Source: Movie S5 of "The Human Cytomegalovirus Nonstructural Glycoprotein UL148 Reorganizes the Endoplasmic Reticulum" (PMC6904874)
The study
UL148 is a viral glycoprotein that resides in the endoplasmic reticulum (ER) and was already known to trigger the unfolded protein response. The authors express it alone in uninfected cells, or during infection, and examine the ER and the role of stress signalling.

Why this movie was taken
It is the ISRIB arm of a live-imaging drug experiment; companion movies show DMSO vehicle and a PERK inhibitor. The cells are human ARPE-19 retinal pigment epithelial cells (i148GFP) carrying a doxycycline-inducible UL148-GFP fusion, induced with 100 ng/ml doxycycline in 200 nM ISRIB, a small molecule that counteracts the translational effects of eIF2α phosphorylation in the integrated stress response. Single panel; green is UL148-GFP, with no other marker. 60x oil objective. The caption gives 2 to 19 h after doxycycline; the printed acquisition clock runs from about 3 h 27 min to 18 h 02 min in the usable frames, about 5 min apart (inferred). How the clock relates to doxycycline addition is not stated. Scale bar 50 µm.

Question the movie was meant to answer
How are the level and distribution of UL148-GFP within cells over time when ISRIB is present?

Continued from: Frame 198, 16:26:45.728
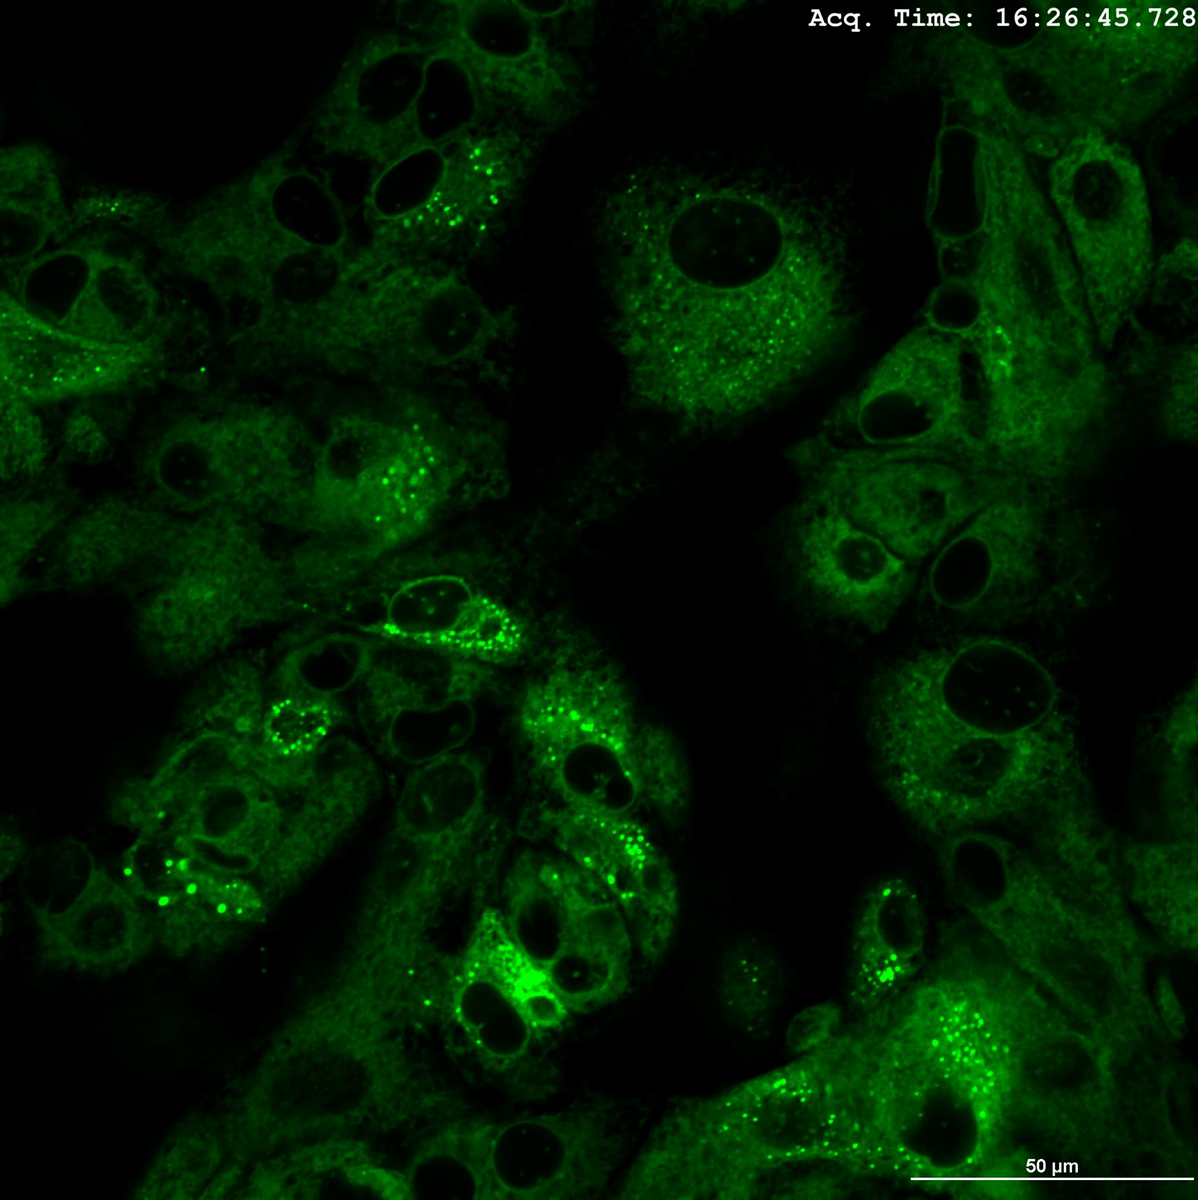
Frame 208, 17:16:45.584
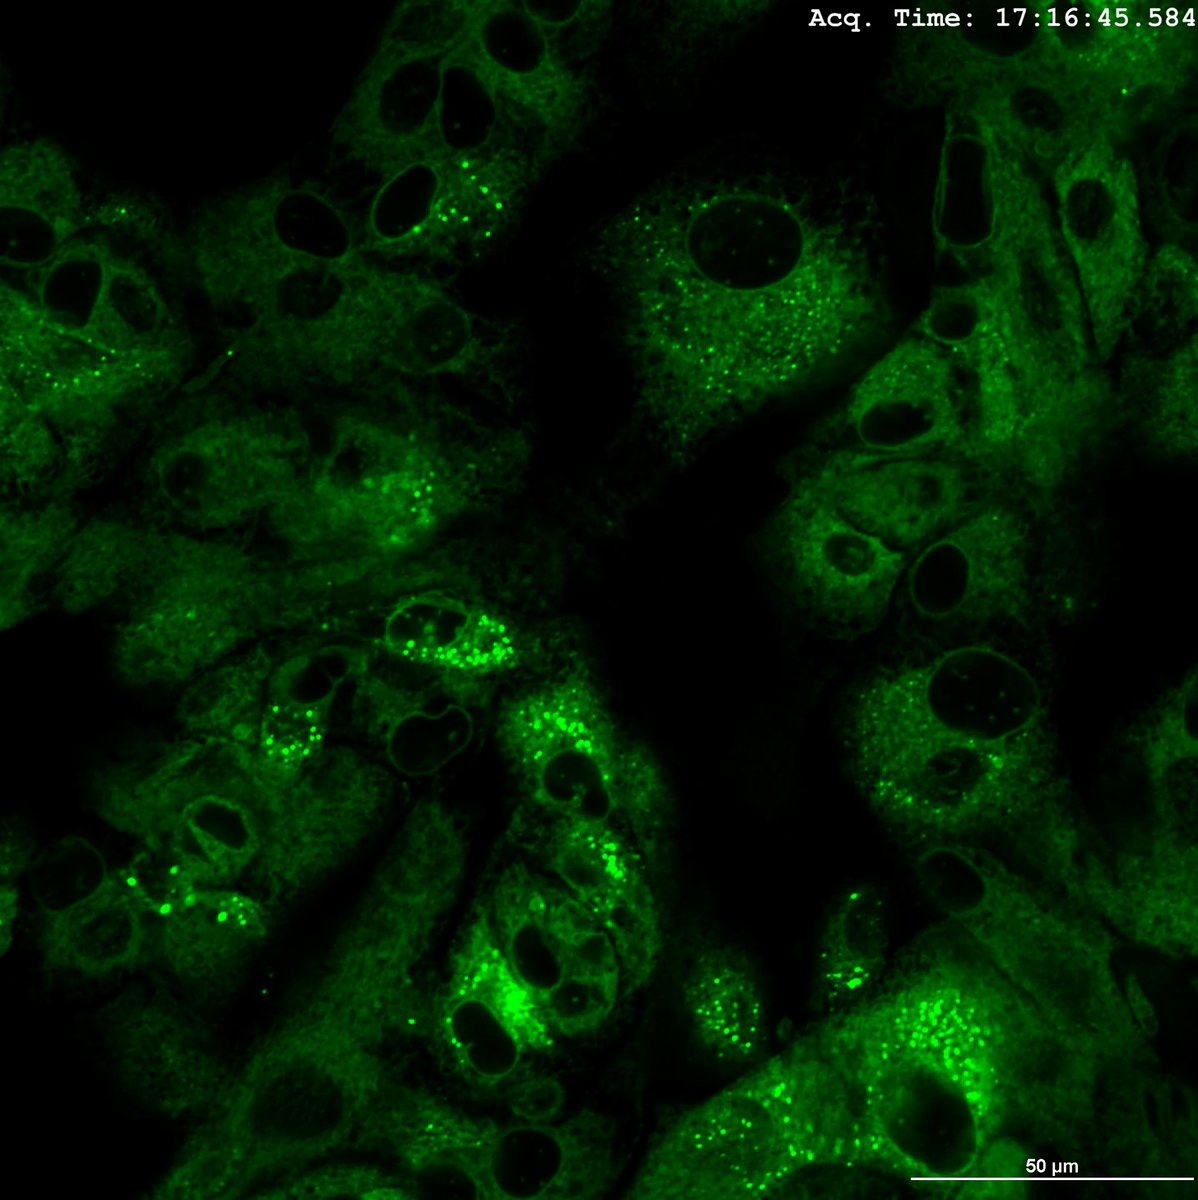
Clustering of UL148-GFP deepens, and another cell clearly joins in. In the large-nucleus cell right of the central gap, faint granularity becomes distinct puncta around the lower dark compartment, and the large isolated cell's specks brighten while its reticular ER persists. In the tapered cell, the brightest expresser and the two cells above the collar, puncta become larger or more crowded. Recruitment from the diffuse ER pool or fusion would explain this, although no single merger can be followed.

The small cell in the gap, a dim patch with only a few beads at the start, shows twenty or more within 50 minutes. It already carried specks two hours ago and has faded and returned since, and its diffuse and punctate signals now rise together, so it probably moved into the optical section rather than clustering that fast.

The bead ring beside the swirling cell deforms into a loose group below a clear nucleus. That weakens my reading of its centre as a small nucleus; a vacuole or other organelle is equally plausible. The beads nevertheless persist, so under ISRIB these are lasting structures.

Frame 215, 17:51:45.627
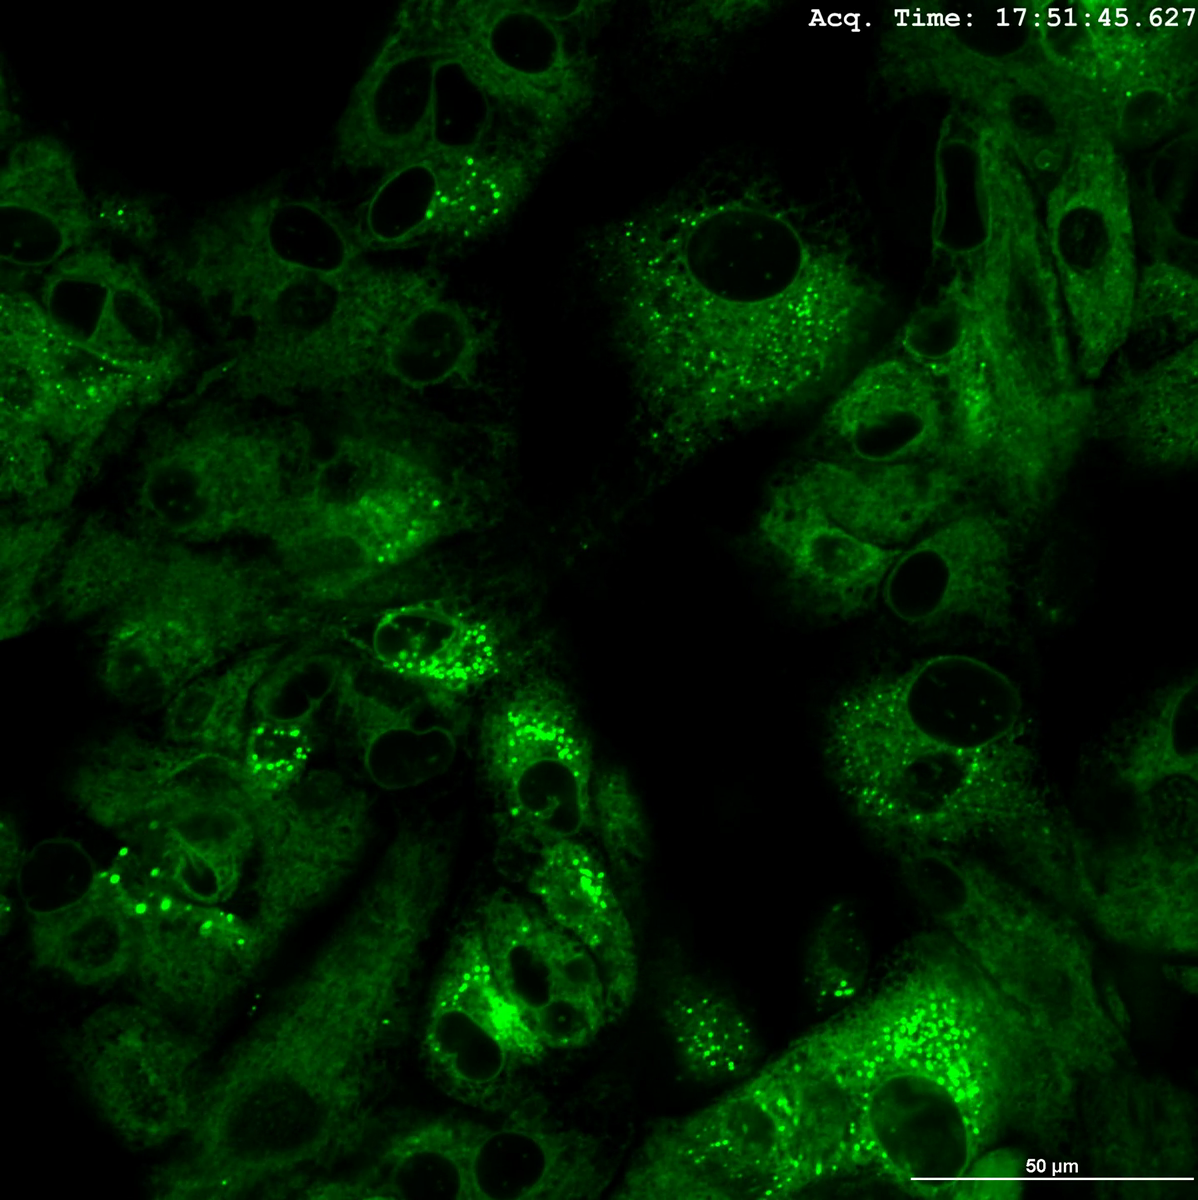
UL148-GFP continues to condense from diffuse ER into discrete puncta, with little overall change in level. The collar around the indented nucleus now shows this most clearly: its upper part resolves into separate beads within about 35 minutes, beside a smooth, intense core. That makes real clustering likelier there than compression alone. In the large isolated cell, specks become more distinct against a more open ER network, consistent with recruitment from the surrounding pool, though a thinner optical section could contribute.

The bead group beside the swirling cell tightens again into a ring around a dark centre, so its loosening was temporary. The beads probably sit in ER, or in vesicles, packed around a deformable organelle or vacuole. The older large beads spread into a chain as their cell reshapes, without dissolving or visibly fusing.

Many cells at the right stay mostly diffuse, and nuclear rims persist. Under ISRIB, clustering is thus still advancing but incomplete late in the recording.

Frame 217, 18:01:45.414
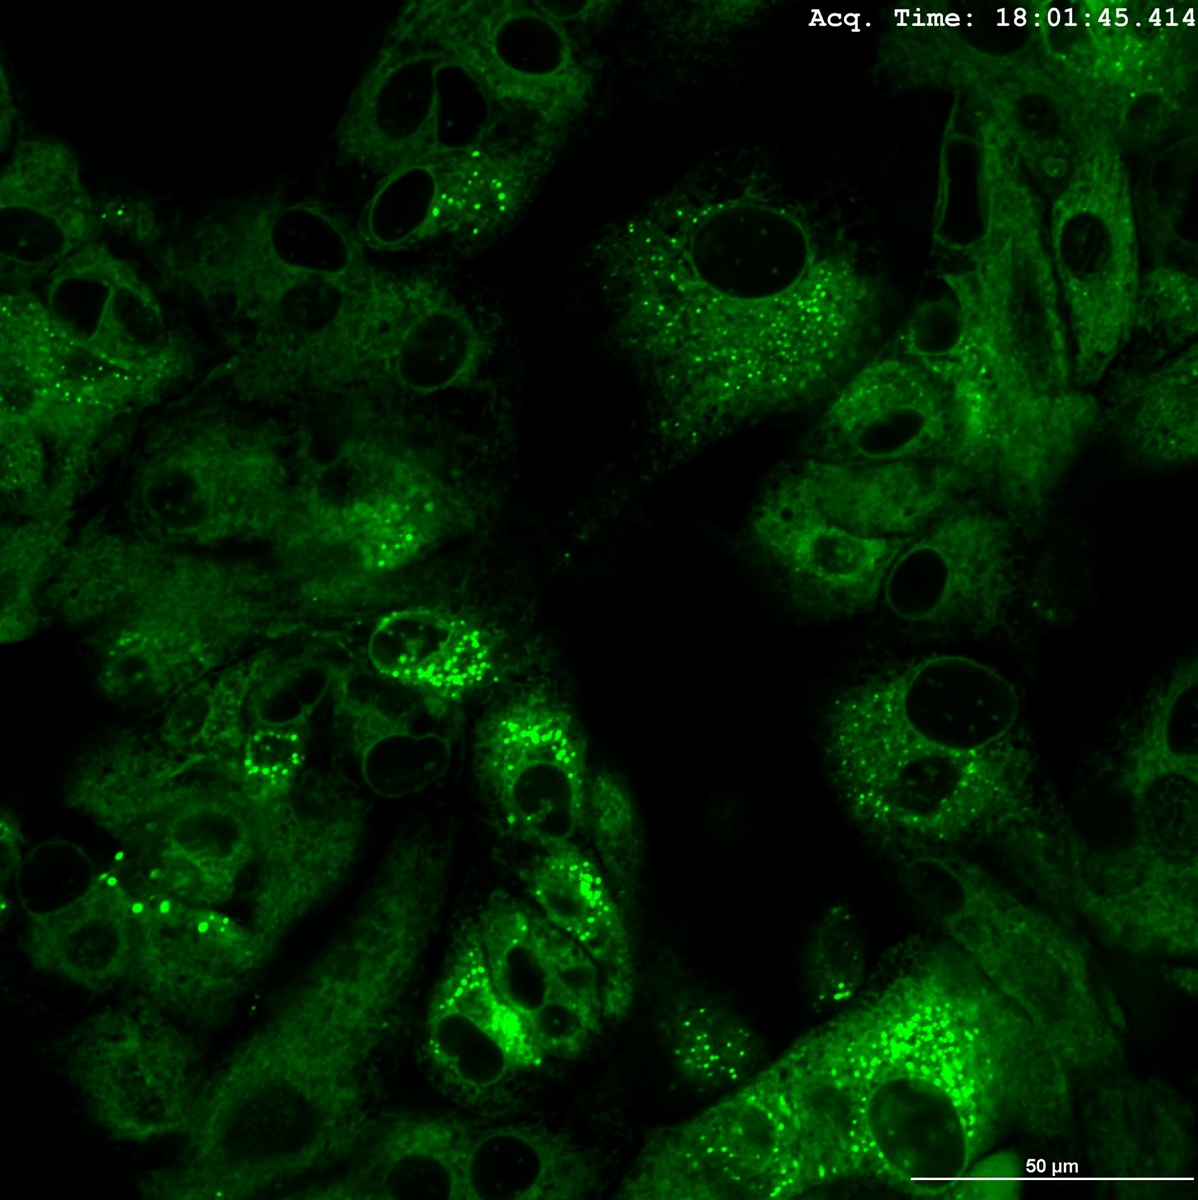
The cells hold UL148-GFP in the same mixed state, part diffuse in the ER and part in puncta; over these ten minutes neither the level nor the number of clustered cells clearly changes. Beads around the indented-nucleus collar, the perinuclear ring and the chain of larger beads all persist while shifting slightly with their cells, and no clear fusion or dissolution appears. Clusters are therefore stable over minutes, and the coarsening noted earlier takes tens of minutes to hours. The swirling cell loses the fold beside its nucleus within five minutes, probably as the nucleus or the optical section moves.

Across the recording, UL148-GFP first accumulates diffusely in ER and nuclear envelope, then gathers asynchronously into puncta from about 10 h, while the diffuse level keeps rising, with some cells still diffuse at the end. ISRIB thus permits both accumulation and clustering. Whether it alters cluster size or timing needs the vehicle and PERK-inhibitor arms, and the compartment holding the puncta needs ER and lysosome markers.

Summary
Doxycycline makes these cells synthesise UL148-GFP, which enters the ER and stays there. ISRIB should keep translation going despite eIF2α phosphorylation, although this movie does not measure translation or stress signalling. Diffuse UL148-GFP emerges at about 2 h 30 min on the clock and by 6 h outlines many nuclei, consistent with ER continuous with the nuclear envelope. A few bright granules precede it and are probably autofluorescent. Diffuse signal then rises at a nearly constant rate to the end, so synthesis exceeds loss, while crawling cells reshape their ER. From about 10 h 10 min a minority gather UL148-GFP into puncta. By 13 h 27 min puncta occupy more cells, and in some they become larger and better separated. The isolated cell, reticular until then, gains specks from about 15 h 15 min and is widely speckled at 18 h. Self-association and recruitment from surrounding ER probably drive this, but vesicle delivery is not excluded. Diffuse ER and nuclear rims persist, so clustering remains partial and asynchronous. Puncta last for hours and deform with their cells.

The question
With ISRIB present, UL148-GFP rises from barely detectable (3 h 27 min) to strong expression in many cells, differing widely between them. It is first diffuse or reticular with nuclear rims (6 h 07 min), then increasingly punctate (13 h 27 min, 16 h 27 min), ending as a mixture of diffuse ER and puncta (18 h 02 min). The punctate share grows faster than the diffuse pool, but both grow. Absolute amounts and the compartment holding the puncta stay unknown. The companion movies suggest what ISRIB changes. In the vehicle field, puncta appear by about 5 h 30 min, are abundant by 8 h and grow into large irregular aggregates; diffuse signal gains only about 8% between 11 h 37 min and 18 h, against about 50% here and 37% with the PERK inhibitor. By one common measure the punctate share at the end is about 13% in vehicle, 3% here and 7% with the PERK inhibitor, where puncta mostly stay round. This fits the stress response limiting accumulation and favouring aggregation, with ISRIB relieving that. It remains tentative: there is one field per arm, vehicle cells express earlier, and the brightest clusters are saturated.

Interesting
First, cells cluster hours apart. The brightest diffuse cell clusters at about 13 h, nearly three hours after the first cell, although the signal around new puncta differs less than twofold between cells. UL148 abundance may matter alongside local concentration, chaperone supply or stress history. I am confident of the asynchrony, not its cause. Track single-cell intensity at onset across doxycycline doses, with a stress reporter.

Second, in the isolated cell total signal still climbs after 16 h while the diffuse level stops rising and puncta gain share; nuclear rims stay largely smooth. UL148 may be drawn from peripheral ER into clusters but remain dispersed in the nuclear envelope, perhaps because their membranes or binding partners differ. Confidence is moderate, since focus may shift and a bright rim could hide small clusters. Combine ER, lamin and lysosome markers with photobleaching, fast volumetric imaging and electron microscopy.

Third, beads beside the swirling cell ring a dark, deformable centre at 16 h 27 min, loosen, then re-form around it by 17 h 52 min. They may sit in ER wrapped around a vacuole or other organelle, or in vesicles docked there. Confidence in the ring is good, in its identity low. Test with organelle markers and correlative electron microscopy.

